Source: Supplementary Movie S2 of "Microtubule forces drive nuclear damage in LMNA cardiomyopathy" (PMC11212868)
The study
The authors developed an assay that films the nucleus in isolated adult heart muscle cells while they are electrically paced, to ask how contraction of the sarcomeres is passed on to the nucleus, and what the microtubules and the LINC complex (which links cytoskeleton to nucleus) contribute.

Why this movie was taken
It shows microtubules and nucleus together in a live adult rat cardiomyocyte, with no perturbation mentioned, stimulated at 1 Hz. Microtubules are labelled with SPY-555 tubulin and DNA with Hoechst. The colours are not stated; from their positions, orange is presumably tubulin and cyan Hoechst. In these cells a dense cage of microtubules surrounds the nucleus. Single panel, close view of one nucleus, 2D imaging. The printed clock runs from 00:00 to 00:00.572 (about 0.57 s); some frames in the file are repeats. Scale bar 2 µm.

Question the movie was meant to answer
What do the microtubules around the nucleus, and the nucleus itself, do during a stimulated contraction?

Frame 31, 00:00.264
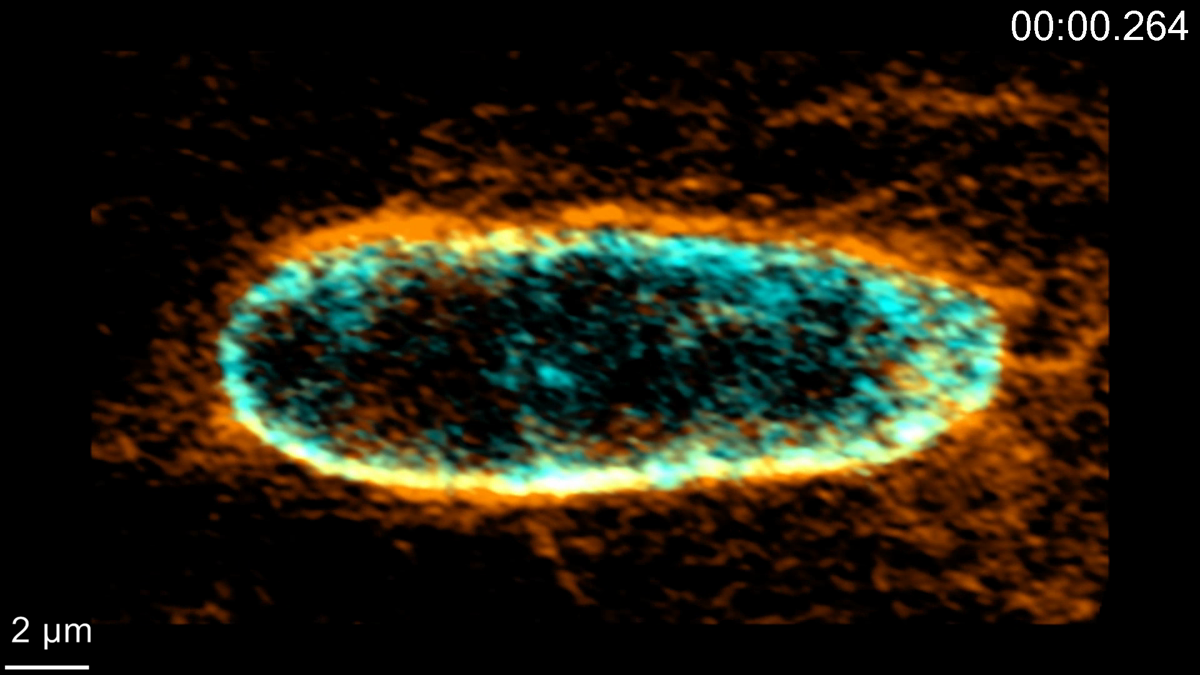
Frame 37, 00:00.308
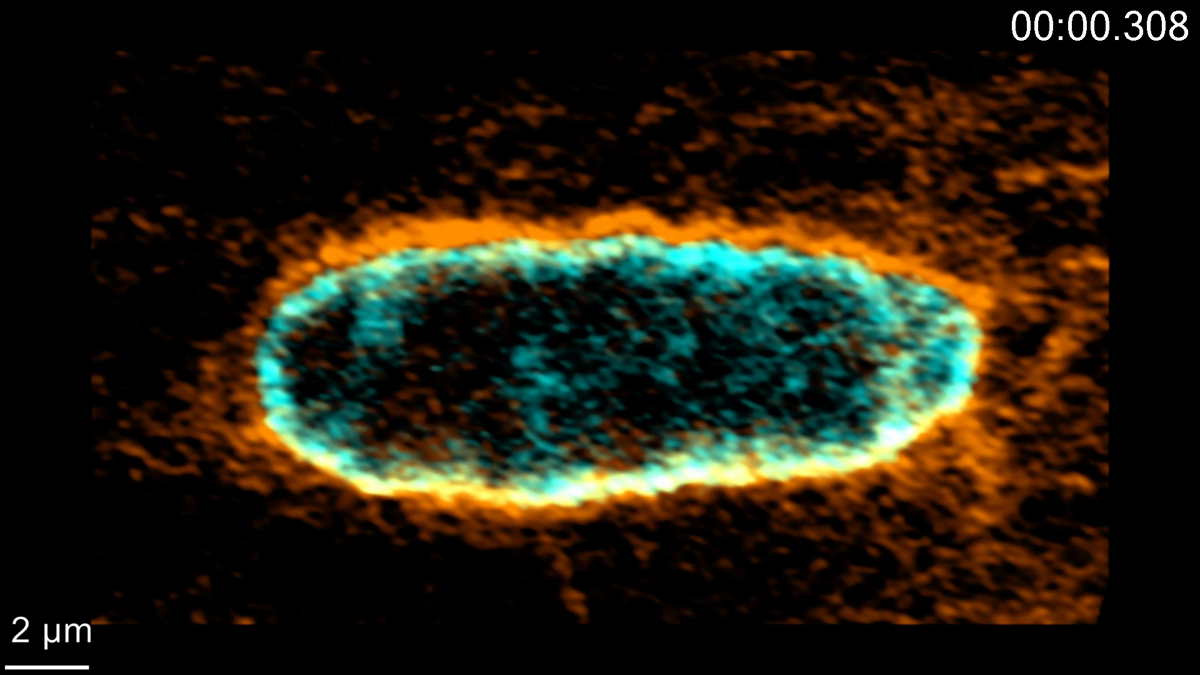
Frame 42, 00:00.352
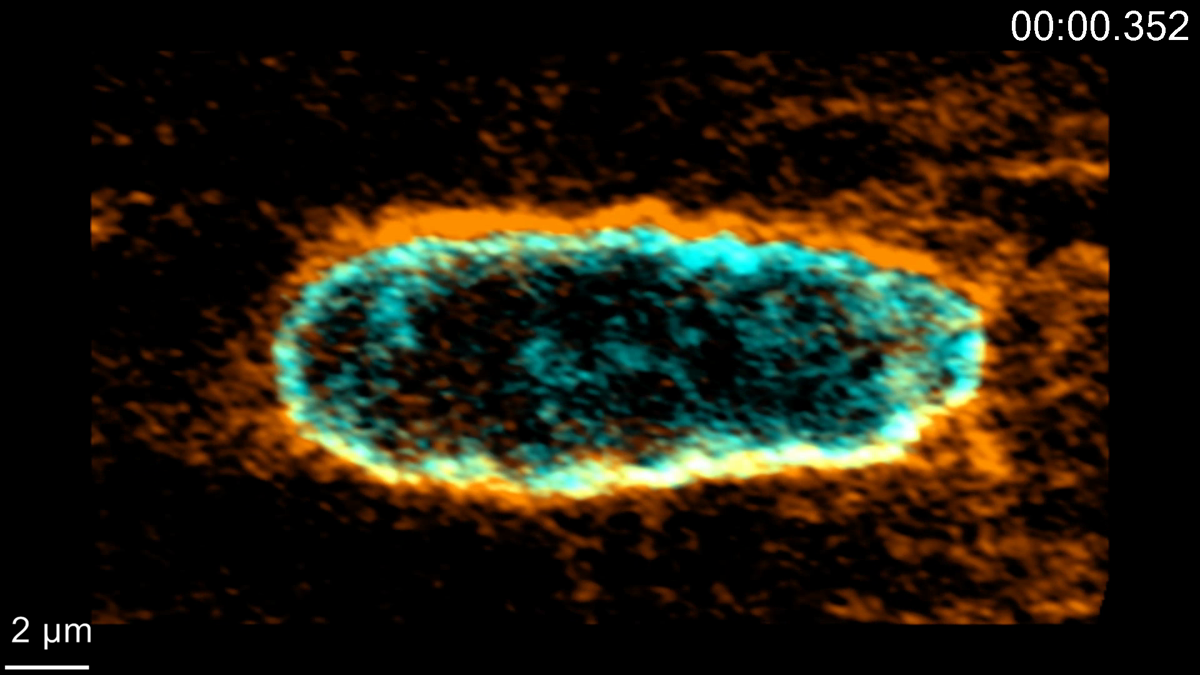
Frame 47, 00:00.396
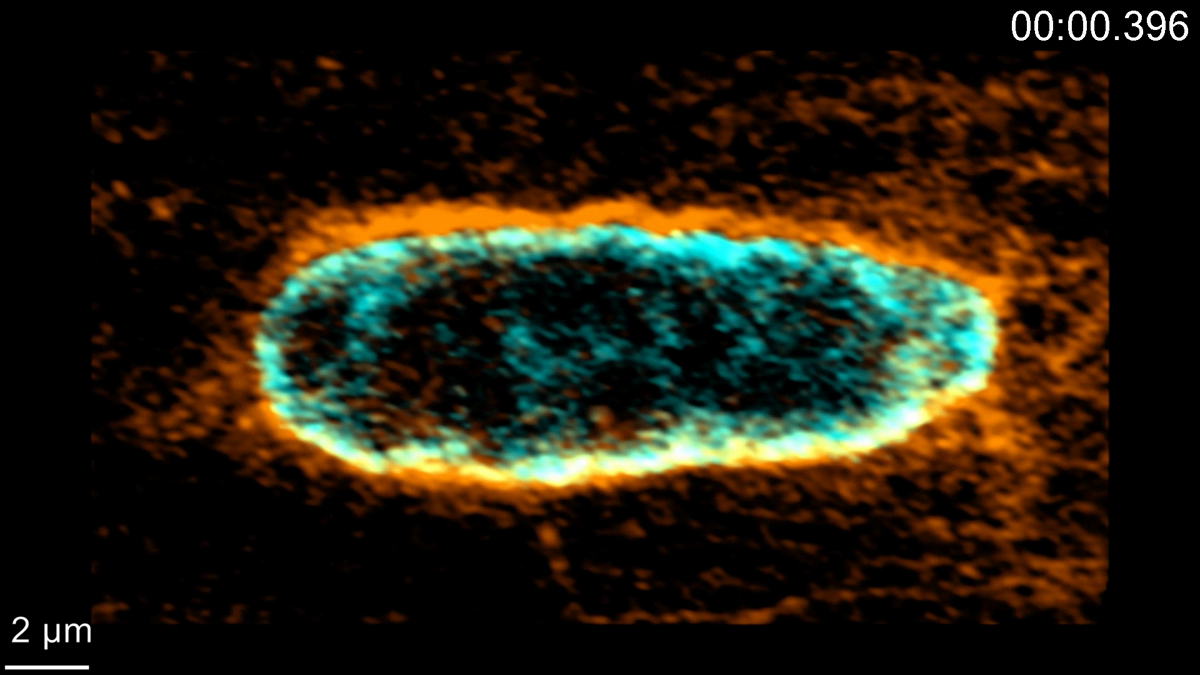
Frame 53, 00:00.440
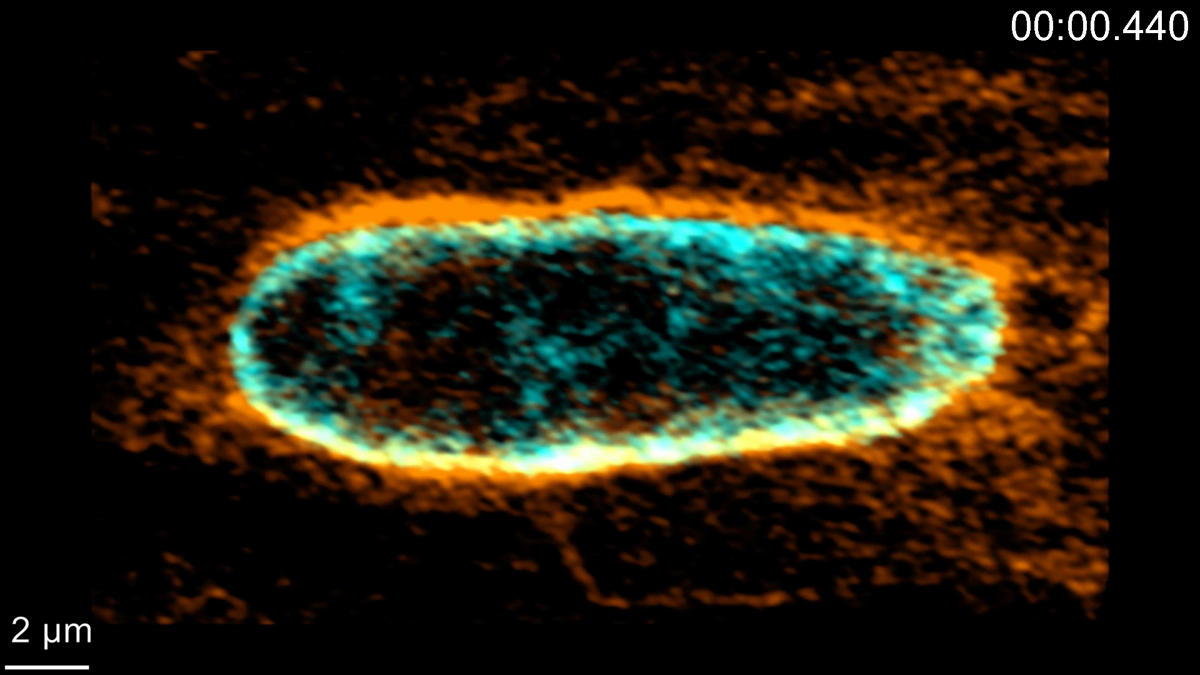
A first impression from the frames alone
Nuclear compression looks uneven: a chromatin-poor zone in the blunt half seems to take much of the strain while the blunt cap moves almost rigidly. Seen: a Hoechst patch stays about 2.7 µm from the blunt pole before, during and after the beat. A uniform 9% compression would shorten that distance by about 0.25 µm. A Hoechst cluster near mid-nucleus comes visibly closer to the patch at 308-352 ms and moves away again by 484 ms. By eye on the contact sheets, the gap falls from nearly 5 µm to about 3.5 µm, well over the 9% of the whole nucleus. Inference: the weakly Hoechst-stained nucleoplasm between them, possibly a nucleolus or decondensed chromatin, may be a soft element in series with a stiffer rim-rich cap. Nucleus-wide length would then hide larger local strain. Caveat: the cluster's texture changes between time points, so it may not be the same chromatin, and these readings give more local strain than the graded displacement in the notes.

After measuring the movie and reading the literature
Nuclear soft spot probably a tracking mix-up
In one beat of one heart-cell nucleus, the blunt end was not rigid and the dramatic local squeeze seen by eye probably came from measuring to two different DNA spots; a smaller extra squeeze of the pale zone remains, is not seen in the dark zone of a second nucleus, and cannot be told from a change of optical section.

The claim needs three things: a rigid cap, a trackable gap that shrinks far more than the nucleus, and the same optical section throughout. The third cannot be tested: one nucleus, one beat, one plane, three contracted images.

A beating heart cell squeezes its nucleus lengthwise. Here length falls from 18.6 to 16.9 µm, 9%.

The cap is not rigid. Its patch comes closer to the blunt pole in three of three contracted images. One measurement disagrees: the free fit at peak gives the cap only -3%.

The gap does not shrink by 30%. Near mid-nucleus lie a chromatin column at 7.1 µm and a bright spot at 8.0 µm. The column can be followed; the spot cannot. To the column, the gap shrinks 2-12% depending on image and method. Measuring to the spot at rest and the column at peak reproduces the reader's numbers; that this happened is inference.

A smaller excess survives. A registration that recovers imposed strains reads -12, -18 and -16% in the pale zone, three of three above the whole nucleus, and the zone narrows 10-16%. Yet uneven strain improves the match by only 0.003 in two images and 0.022 in the third.

Texture correlation drops in systole, and the right end changes from grazing cut to clean rim while tubulin over the right interior nearly vanishes, so the section changes there. In the pale zone itself tubulin hardly changes, so section change as the cause of the residual is untested. Area loss is no evidence: width rises about 2%, as the paper reports.

The second nucleus, Movie S1, goes against the proposed mechanism. Its dark zone strains less than the whole nucleus in 11 of 12 contracted frames over four beats, and the method would have found a -15% dark zone. S1 is not perfectly even either: its left tip strains less in 12 of 12 frames, outside the uniform control. That partly favours a stiffer tip, but not a soft dark zone; the opposite tip is inconsistent.

The paper's figures and Methods viewed report only whole-nucleus measures. PMC10786458 finds lightly packed chromatin and nucleoli resistant, and says a similar density dependence was reported in beating cardiomyocyte nuclei by Ghosh et al. 2019, which I could not open.

Conclusion, for this nucleus only: the striking soft zone is probably a landmark mismatch; a modest excess is seen, its cause untested, and uneven strain as such is already known.

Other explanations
1. The pale zone really strains more (about 20%). For: checks as above. Against: the dark zone in S1 shows the reverse (11 of 12 frames); trackable landmarks give little more than the global strain; negligible fit gain at f37 and f42. Even if true, softness is untested and a pale nucleolus would be expected to resist deformation.
2. Uneven strain of another pattern, such as less strain at a tip (about 10% as the main account of S2). For: S1 left tip strains less than the whole in 12 of 12 frames (-0.5 to -5.5% against -5.6 to -8.2%), outside the synthetic uniform control (-6.3 to -10.4%). S2 f42 cap -3.0%. Against: opposite S1 end is inconsistent (-10.9 to +1.1%); S2 strip matching shows a shortening cap; fit gain in S1 is only 0.001-0.005.
3. Left-right lag in re-lengthening: f47 column -0.86 µm while the whole nucleus is -0.95 µm; one image only.
4. Scan distortion, repeats, saturation: minor or excluded.

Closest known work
Nearest opened: PMC10786458 (eLife 2024, passages). It maps strain inside nuclei against chromatin density with heat-driven flow: medium-dense chromatin is most compliant, lightest and densest resist most, nucleoli are particularly resistant. It states that a similar non-linear relation between hydrostatic strain and chromatin density was reported in cardiomyocyte nuclei during spontaneous contraction by Ghosh et al. 2019. So uneven strain tied to chromatin density in beating cardiomyocyte nuclei is already in print; only a paced adult rat nucleus with a pale zone as main strain site would be new, and its sign disagrees with light chromatin being resistant.
PMC8769958 (Ghosh et al. 2019): tried, not in the open collection; known here only through checks.
PMC12611788 (published source, passages): no regional strain in the passages seen.
PMC12359041: not opened, abstract only; tethered heterochromatin stiffens simulated nuclei.

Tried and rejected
Rejected: strip matches at 8.5-10 µm in systole (r 0.44-0.58 with jumps); wide-band patch positions; area loss as evidence for section change (a check agrees with Fig. 1C). Narrowed: my earlier statement that S1 compresses linearly (strip r2 0.925-0.996); the finer fit shows a less-strained left tip and more strain in the segments beside the dark zone, up to -12.8 and -17.2%, so I no longer claim even compression in general. S1 rest4 against rest1 matches poorly in places, so references were taken per beat. Controls: synthetic uniform and local compression in both movies; neither simulates change of plane. In S1 the segment errors under uniform strain reach about +/-4 points. Not possible: z-stack, raw data, more beats of the S2 nucleus, nucleolar label.

